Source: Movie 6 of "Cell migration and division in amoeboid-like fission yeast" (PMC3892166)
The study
The authors ask what the cell wall does for cell shape and division in Schizosaccharomyces pombe, normally a rod-shaped, walled, non-motile yeast. They use cells lacking pck2, a protein kinase C homologue needed to make cell wall glucans. The wall is digested with enzymes and the cells are then left to recover in osmotically stabilised medium. They rebuild only a weak or partial wall and have abnormal rounded shapes (called RP-pck2Δ cells).

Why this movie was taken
It belongs to the part of the study that follows how these wall-defective cells behave around cell division. It is a single-panel, transmitted-light (DIC) time-lapse with no fluorescent marker, so nuclei and the actomyosin ring are not labelled. Images were taken every 15 min for 150 min (11 frames). Microscopy was generally done at 25°C. No clock or scale bar is visible in the frames supplied; the sorbitol concentration for this movie is not stated.

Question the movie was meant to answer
How do the outline and number of cell bodies change over time in cells with a defective wall, and does a septum appear if they divide?

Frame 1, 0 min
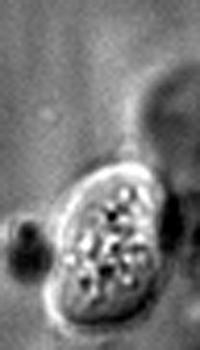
A fission yeast cell normally keeps its rod shape because a stiff wall of α- and β-glucans resists turgor and confines growth to the tips. At division, an actomyosin ring at the cell middle closes while glucan synthases build a septum behind it, and digestion of the primary septum then frees the daughters. Pck2, acting with Rho GTPases, promotes the synthesis of these glucans. Without it, and after enzymatic wall removal, the cell rebuilds only a weak or partial wall and relies on external osmolyte to avoid bursting. The movie asks what such a cell can still do: whether it holds one shape, whether its body divides, and whether a septum accompanies that division.

At the start the main cell is a single, intact body that has lost the rod form, being broad and ovoid with a slightly indented flank beside a small neighbouring body. That dent may be contact, a soft surface or an early constriction; one frame cannot say. No septum crosses the cell. Its cytoplasm is crowded with refractile granules, probably vacuoles and lipid droplets, while the end regions look smoother. The sharp, unbroken margin suggests an intact plasma membrane, but DIC cannot show how much wall covers it, nor the nuclei or ring, so cell-cycle stage is unknown.

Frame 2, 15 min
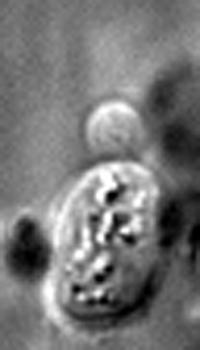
The cell has most likely begun to extrude part of its contents through a weak spot at one end. A small sphere that was absent at 0 min now sits against the upper pole. Its roundness suggests that membrane tension shapes it, with little wall to confine it: where glucan is thin or missing, turgor can push membrane and cytosol outward. The sphere looks smooth, so few large granules have entered it, perhaps because the opening is narrow. No connecting neck is resolved, and 15 min is long enough for a separate body to have drifted in, so its origin remains an inference. The main body keeps its size and sharp margin, which fits: the sphere holds only about 7% of its volume, too little to shrink it noticeably.

Inside, granules have regrouped, some nearer that pole, leaving a smoother lower flank. No septum is visible and the flank dent has not deepened, so mid-cell division is not evident; whether the sphere carries a nucleus is unknown.

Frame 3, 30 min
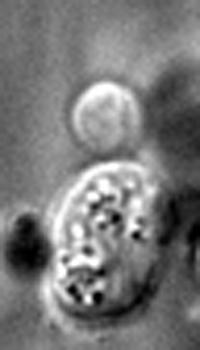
The cell is probably still pushing cytosol and membrane out through the weak spot at its upper pole. The sphere there has widened by about a quarter, roughly doubling its volume, while its base stays close to the pole. This growth in place favours extrusion over a body that merely drifted in, although a detached sphere could also swell by taking up water or slip further into focus. Turgor would drive the flow, and a round outline suggests that tension in a thinly walled or bare surface balances it. The sphere now holds about a seventh of the main body's volume; supplying the increase would shrink the parent's dimensions by only a few percent, so its nearly unchanged outline does not rule out transfer.

The sphere remains free of large granules, whereas those in the parent have rearranged, with a dense group at the lower end, so its cytoplasm remains mobile. No septum or mid-cell furrow is visible, and no neck is resolved.

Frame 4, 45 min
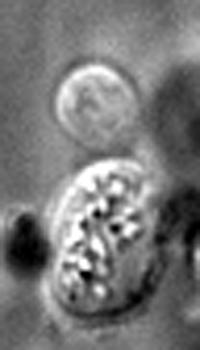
The cell is probably still feeding cytoplasm into the sphere at its upper pole, with no sign of slowing. The sphere's diameter has grown by about a fifth, so its volume is up by roughly 75% and now approaches a quarter of the parent's. It expands mainly away from the parent while its base stays near the pole, as expected if material enters there and a thin or absent wall lets the surface yield.

Faint mottling inside the sphere suggests cytoplasm with fine structure rather than clear fluid, though large granules remain in the parent. If the parent had supplied the whole sphere from a fixed volume since 0 min, its dimensions should have fallen by about 9%, yet its outline is no smaller. Water uptake, or new membrane and cytoplasm, therefore probably makes up much of the volume, and swelling of a separate body is not excluded.

The parent's granules have spread along one flank, leaving a smooth region on the other that could hold the nucleus, although DIC cannot identify it. No septum, mid-cell furrow or connecting neck is visible.

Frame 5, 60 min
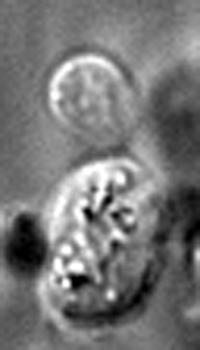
The outgrowth is probably still joined to the parent and growing, but much more slowly and now by lengthening. It has not widened measurably, yet it is about 15% longer along the axis to the parent, adding only about a tenth to its volume against roughly three-quarters in the previous interval. The driving pressure may be falling as the two bodies equilibrate, or the surface may be stiffening with new glucan that holds its width; DIC cannot separate these.

The shape is new evidence: it has lost perfect roundness and draws out toward the parent's upper shoulder, where its margin fades. A free, tension-rounded body should stay spherical, so this taper favours a tether or narrow neck there, although none is resolved and DIC shading weakens that edge. Coarser mottling inside suggests small organelles are present, either imported or newly formed.

In the parent, granules have regrouped into a lower cluster and a looser upper one, with the smooth flank persisting, so its contents remain mobile. Its outline barely changes, and no septum or mid-cell furrow is visible.

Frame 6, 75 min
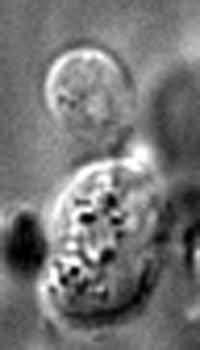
The cell is starting a small new bulge at its upper shoulder, or has something caught there. A compact refractile knob, absent at 60 min, now sits on the parent's margin, and a dark edge divides it from the base of the first outgrowth. That position fits a second weak patch of wall yielding beside the first. It could instead be material at a neck between parent and outgrowth, toward which the taper points, a fold of membrane, or local wall material; DIC cannot say which.

The outgrowth's width hardly changes while its length rises by about 4%, so growth remains slow and mainly along the axis to the parent. A few small, high-contrast granules now lie inside it, consistent with organelles following cytosol from the parent, though some may have formed there or come into focus.

Many parental granules have switched from bright to dark, largely a focus effect, so their detailed movement is unreadable. The parent's outline holds, and neither a mid-cell furrow nor a septum at the junction is resolved.

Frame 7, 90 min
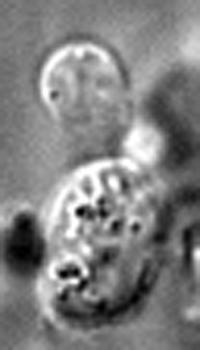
The cell is probably opening a second outlet at its upper shoulder. The small knob seen there at 75 min has become a distinct rounded body, a little over one and a half times wider and perhaps four times larger in volume. It grows outward with its base at the parent's margin, as the first outgrowth did, so turgor is probably pushing membrane and cytosol through a weak patch of wall. A swelling beside the first outgrowth's neck, or a separate body settling there, is also possible. At about 2% of the parent's volume, it could fill without visibly shrinking the parent, whose outline holds.

This favours the second-bulge reading of the 75 min knob over material lodged in a neck. The first outgrowth keeps its width and lengthens by only about 3%, so its growth remains slow, and it keeps its taper toward the parent. Parental granules have regrouped, so the cytoplasm remains mobile. No septum or mid-cell furrow is visible.

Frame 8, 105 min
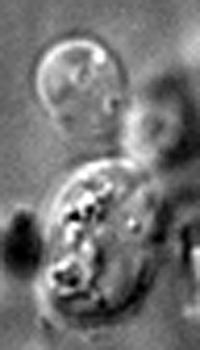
The cell is probably now venting mainly through its second outlet, at the upper shoulder. The body there has widened by nearly half, roughly tripling its apparent volume to about 8% of the parent's, and it expands outward while its base stays at the parent's margin. That repeats the first outgrowth's early fast phase and favours a second bulge over a settled particle, although its soft, ringed look means it lies out of focus, which may exaggerate its size.

The first outgrowth has stopped enlarging measurably in either width or length. If both share the parent's turgor, the newer and softer outlet could take most of the flow, or the first may have stiffened with glucan or sealed off. A faint strip now shows between its base and the pole, and it sits slightly farther from the parent, which leans toward sealing. It keeps its pear shape, narrowing toward the parent, and its granules have changed position, so its contents are still mobile.

In the parent, granules have gathered along one flank, leaving a broad smooth region opposite that could hold the nucleus or a large vacuole. The parent's outline holds, with no septum or mid-cell furrow.

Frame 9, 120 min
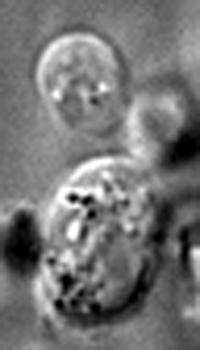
The first outgrowth now looks like a separate body. It has moved away from the parent by about 5% of its own length without enlarging, and its base shows a faint, closed, rounded margin with a clear gap to the pole. Until 105 min it lengthened with its base near the pole, so withdrawal of the base without growth fits a narrow neck sealing under membrane tension, perhaps helped by an actomyosin ring that DIC cannot show. A thin out-of-focus tether remains possible. Its granules have moved again and its mottling is finer, so the cytoplasm inside stays mobile and the membrane intact.

The second body has nearly stopped enlarging but has drawn out into a pear shape, with a stalk-like base reaching the parent's shoulder. That supports outflow through a narrow opening there, though blur hides whether the stalk is continuous.

In the parent, granules have spread into the upper part of the smooth region, leaving a smaller ovoid clear zone, possibly nucleus or vacuole. Its outline holds, with no septum or mid-cell furrow, so body number is probably rising without visible septation.

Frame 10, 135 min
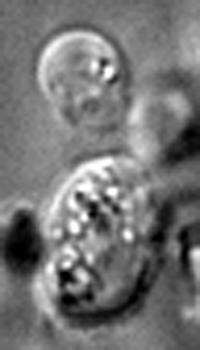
The first sphere is now probably an independent, membrane-bounded body. It has not widened, and the gap between its base and the parent's pole is slightly larger, which fits the sealing suggested at 120 min, although a thin tether outside the focal plane is still possible. Its lower part remains narrower than its dome even without a visible attachment. Pure membrane tension should round up a free body, so some patchy wall or internal cortex may be holding this shape. Its refractile granules have moved from the lower half to the upper flank, and a small ring-like structure, perhaps a vacuole, lies near the base, so its cytoplasm is still mobile.

The second body broadens slightly while its base stays at the parent's shoulder, so slow outflow may continue, but blur makes this little more than suggestive.

The parent's granules form upper and lower groups again, beside a persistent clear zone. With its outline steady and no furrow or septum, this regrouping looks like cytoplasmic mixing rather than division.

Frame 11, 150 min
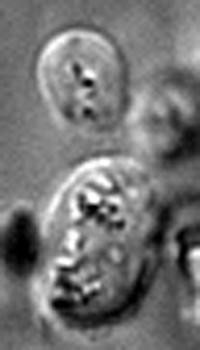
The first body now behaves as a separate, membrane-bounded body that holds an ovoid form. Its base is a broad, closed curve, with the gap to the parent still open and no tether resolved. One lower flank looks slightly fuller, but length and maximum width barely change and it is still about 1.3 times longer than wide, as it was at 120 min. A free body shaped only by membrane tension should have become a sphere, so the persistent ovoid supports the 135 min suggestion of some patchy wall or cortex. Its granules have regrouped into a central column, so the contents remain mobile.

The second body has lost its crisp pear outline and looks mottled. Organelles may have entered it, or its edge may have collapsed, but it is out of focus and its link to the parent cannot be judged.

The parent keeps its outline, with granules regrouped around a clear zone. Over 150 min, body number probably rose by outgrowth and sealing, without a visible septum or mid-cell furrow. Whether the new body has a nucleus, or an actomyosin ring helped sever it, remains unknown.

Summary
In fission yeast, a glucan wall holds turgor and confines growth to the tips, and division normally builds a septum behind the actomyosin ring. This wall-defective pck2Δ cell starts as one broad, ovoid body (0 min). By 15 min a small sphere sits at its upper pole. It grows quickly to 45 min, from about 7% to nearly a quarter of the parent's volume. It then keeps its width but lengthens by about a quarter to 90 min and tapers toward the parent, probably because cytoplasm enters through a weak patch of wall. Small granules are visible inside it by 75 min. A knob at the parent's shoulder, new at 75 min, becomes a second body that enlarges to about 105 min and looks stalked at 120 min. By then the first body has stopped growing, moved slightly away and shows a closed base with a clear gap from the parent; it stays ovoid to 150 min. The parent's granules keep regrouping, and its main outline persists. Outgrowth followed by sealing fits best, and the authors' legend reads the two bodies as consecutive protrusions that separate from the mother. No neck was resolved, so the frames alone do not prove the origin.

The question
The movie answers this partly. Visible bodies beside the parent rise from none to two: the first appears at 15 min and looks separate from 120 min, while the second appears at 75–90 min and remains of uncertain attachment here, although the legend counts it as separated. The parent stays broadly ovoid, whereas the first body goes from round to tapered to ovoid. No septum is resolved in any frame, either across the parent or at the junctions, and no mid-cell furrow forms. The first body therefore probably formed without a visible septum. Unlabelled DIC could miss a thin septum, and without nuclear or ring markers this cannot be called complete cell division.

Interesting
First, the parent does not shrink although the first body ends at roughly a third of its volume; its projected area is, if anything, a few percent larger. In the same paper's retraction movie, the pck2Δ cell body loses about a third of its projected area as its protrusion fills. Fission yeast protoplasts without walls carry no detectable turgor (PMC10274794), so emptying under pressure alone is a poor fit here; water uptake, or new membrane and cytoplasm, probably supplies the difference. Confidence is moderate, since depth was assumed. Three-dimensional imaging with a membrane dye, plus photobleaching of cytosolic GFP to test continuity, would test this.

Second, the second body's rapid growth comes as the first stops enlarging and parts from the parent. The outlets may share one pressure source, or the first may have sealed or stiffened; but the first had already slowed by 60 min, before the second appeared, so competition cannot explain all of it. Confidence is low, with one cell and a blurred second body. Osmotic shifts, laser puncture of one body and glucan staining could test this.

Third, the first body's granules keep moving after it looks separate, and it stays about 1.3 times longer than wide instead of rounding up, so some wall or cortex may hold it. It may be a viable daughter or merely an enclosed fragment of cytoplasm; confidence is moderate for mobility, low for viability. Histone and ring markers, glucan staining, a viability dye and longer imaging would show whether it has a nucleus, a wall and growth.

